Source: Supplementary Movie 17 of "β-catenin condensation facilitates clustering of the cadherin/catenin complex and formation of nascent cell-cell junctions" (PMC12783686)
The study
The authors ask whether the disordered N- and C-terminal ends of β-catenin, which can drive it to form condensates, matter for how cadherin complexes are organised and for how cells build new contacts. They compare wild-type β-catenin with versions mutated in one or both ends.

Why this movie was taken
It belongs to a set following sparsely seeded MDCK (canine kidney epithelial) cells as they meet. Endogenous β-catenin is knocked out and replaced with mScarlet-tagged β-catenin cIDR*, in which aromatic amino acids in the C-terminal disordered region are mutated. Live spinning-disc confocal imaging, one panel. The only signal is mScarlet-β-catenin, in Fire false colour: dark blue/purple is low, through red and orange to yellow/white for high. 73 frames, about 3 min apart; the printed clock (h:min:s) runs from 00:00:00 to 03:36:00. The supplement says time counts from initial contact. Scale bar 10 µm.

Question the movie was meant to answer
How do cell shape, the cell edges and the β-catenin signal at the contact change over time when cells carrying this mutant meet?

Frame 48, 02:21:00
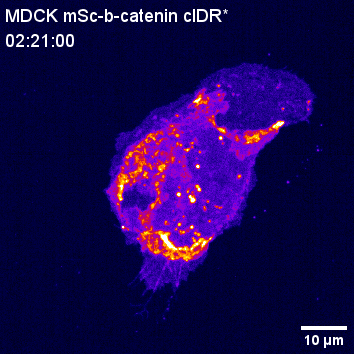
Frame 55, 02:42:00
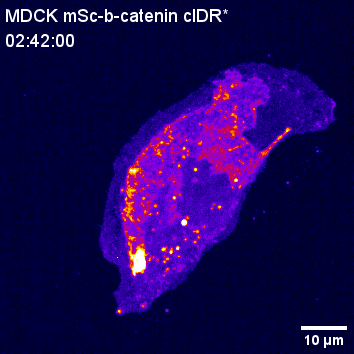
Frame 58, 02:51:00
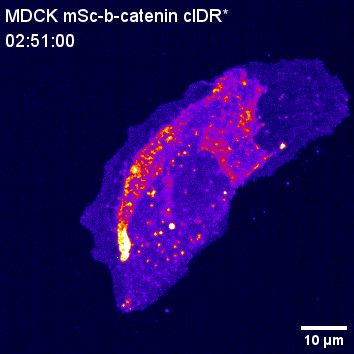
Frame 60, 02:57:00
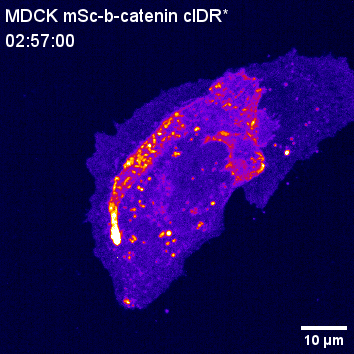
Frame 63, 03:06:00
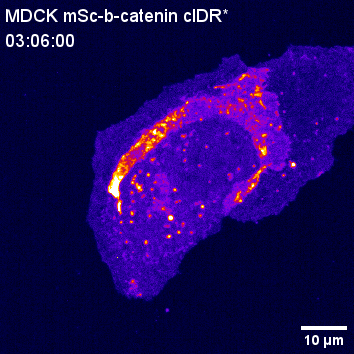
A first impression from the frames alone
Two lamellae, probably of one cell, close around the partner's arm without a β-catenin border: possible self-contact elimination. Seen: a lamella widens outside the beaded flank border from about 02:33, with the dense clump lying in the notch between it and the puncta-rich cell's lower lobe. By 02:42 the notch has closed, and at 02:45-02:57 the lamella is continuous with that lobe, with no enriched line between them, while genuine cell-cell edges nearby are enriched. Inference: both edges belong to the puncta-rich cell, which spread around its partner's arm and met itself. Established: self-contacts of epithelial cells carry cadherin and can be removed by membrane fusion. A self-contact resolved within about one or two frames in a β-catenin mutant would be a separate test of what these mutants can do. Simple extension of one continuous lamella below the arm, with no self-contact at all, is the main alternative.

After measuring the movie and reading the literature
A notch in a spreading cell edge fills in
In one pair of kidney cells carrying mutant β-catenin, a gap in the outer edge beside the neighbour's arm filled within three minutes and left no visible border, probably because one cell's thin edge spread past the arm rather than because a cell touched and fused with itself.

No test of ownership or fusion can be run on this event: it has one colour, no depth and a frame every 3 minutes. What follows is one event in one movie.

The event is real. From 02:33 a thin lamella grows outside the bright beaded band on the lower-left flank, while a second lobe regrows below the dense β-catenin clump. At 02:39 a notch lies between them, with the clump at its base. At 02:42 it is gone, and the margin then stays one sheet.

No border is visible at the join in 6 of 6 frames: a strip just inside the margin stays near 18-31, apart from puncta at the lower tip in one frame. The same strip finds the real contact clearly in only 3 of 5 early frames, and a line detector had no power in the first closed frame. A weak or brief line could be missed.

A cell meeting and fusing with itself is not needed. The edge moved at most 3.3 µm from where it already was, within the usual range of this movie, and no hole or double-brightness overlap was seen. A concave edge moving past the tip of the neighbour's arm gives the same pictures.

Whose edge it is remains inferred. The two cells are equally bright before contact. With edge distance matched, the outer lamella (21-25) is as close to the partner (19-23) as to the lower lobe (24-29), or closer. This speaks mildly against the reader's single owner, and I have raised the two-cell rival for it. The area that the arm vacates looks borderless by eye but is not measurably featureless.

The support for one owner comes from Supplementary Movie 16, 1 of 5 other movies opened. There one cell is two to three times dimmer, and the lamella outside the bright cell's arm matches the dim cell and runs around the tip without a border. No notch closes there, so it supports the arrangement, not the closure. The two wild-type movies opened showed no clear equivalent in sampled frames, too few to link any of this to the mutation.

The paper uses this movie to show persistent protrusions without a straight junction; Fig. 6E stops at 1:57, before the event, and Fig. S6 shows only blots and monolayers. It also reports delayed enrichment in this mutant, so a missing line is weak evidence. Ordinary spreading of one sheet is favoured (about 65%); this is established behaviour of lamellae, not a new result. Self-fusion stays near 10%.

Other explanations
1. One cell meets itself and the contact is opened by membrane fusion within 3 min: about 10%. For: two lobes flank a notch one frame before it fills. Against: no line, hole or double-brightness overlap. Not testable at 3 min.
2. Self-contact or self-overlap that recruited little mutant β-catenin: about 8%. For: delayed enrichment in cIDR* cells (Fig. 6D), and the strip found a real contact clearly in only 3 of 5 frames. Against: a patch was already enriched in the first touching frame of this pair, and the join has single-layer brightness.
3. Lamellae of two different cells abutting without enrichment: about 13%. For: the outer lamella's brightness is as near to the partner's. Against: other borders in the movie are enriched; no border seen for at least 15 min; the Movie 16 analogue has one owner.
4. Display, focus or splice artefact: about 4%. Against: no repeated frames (minimum difference 4.8) and smooth margins before and after.

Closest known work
PMC12783686 (source; passages, Fig. 6 and Fig. S6 opened) is nearest: same pair, same persistent protrusions; the only thing left is the unremarked filling of one notch.
PMC10173786 (passages opened): Arp2/3- and WAVE-2-driven lamellipodia-like protrusions at MDCK junctions; same cell type and protrusive activity, but confluent monolayers, folds of about 0.8 µm and no self-contact.
PMC5931541 (search opening only, not opened): auto-fusion of a C. elegans tube by AFF-1; same kind as the claimed self-fusion, which is not shown here.
Papers on epithelial self-contact removal by membrane fusion are a remembered lead; searches 20, 26, 29, 30 and 35 did not return them, so not tested.

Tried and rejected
Ownership by brightness: undecided in the main movie even with edge distance matched; works in Movie 16 only. Earlier hand-placed boxes in frame 66 (outer 15, lobe 30, partner 15 and 22) suggested the partner; the matched strips gave 23, 25 and 23, so the boxes were set aside, though they pointed against my reading. Line detector in frame 55: no power there. Short hand-placed paths across the join: controls misplaced, not used. Vacated-area brightness: not clean, so dropped as measured support. Thin strip outside the clump: near the blur limit in frame 54. Tracing ownership by eye through the overlap at 01:20-02:30: unreliable.

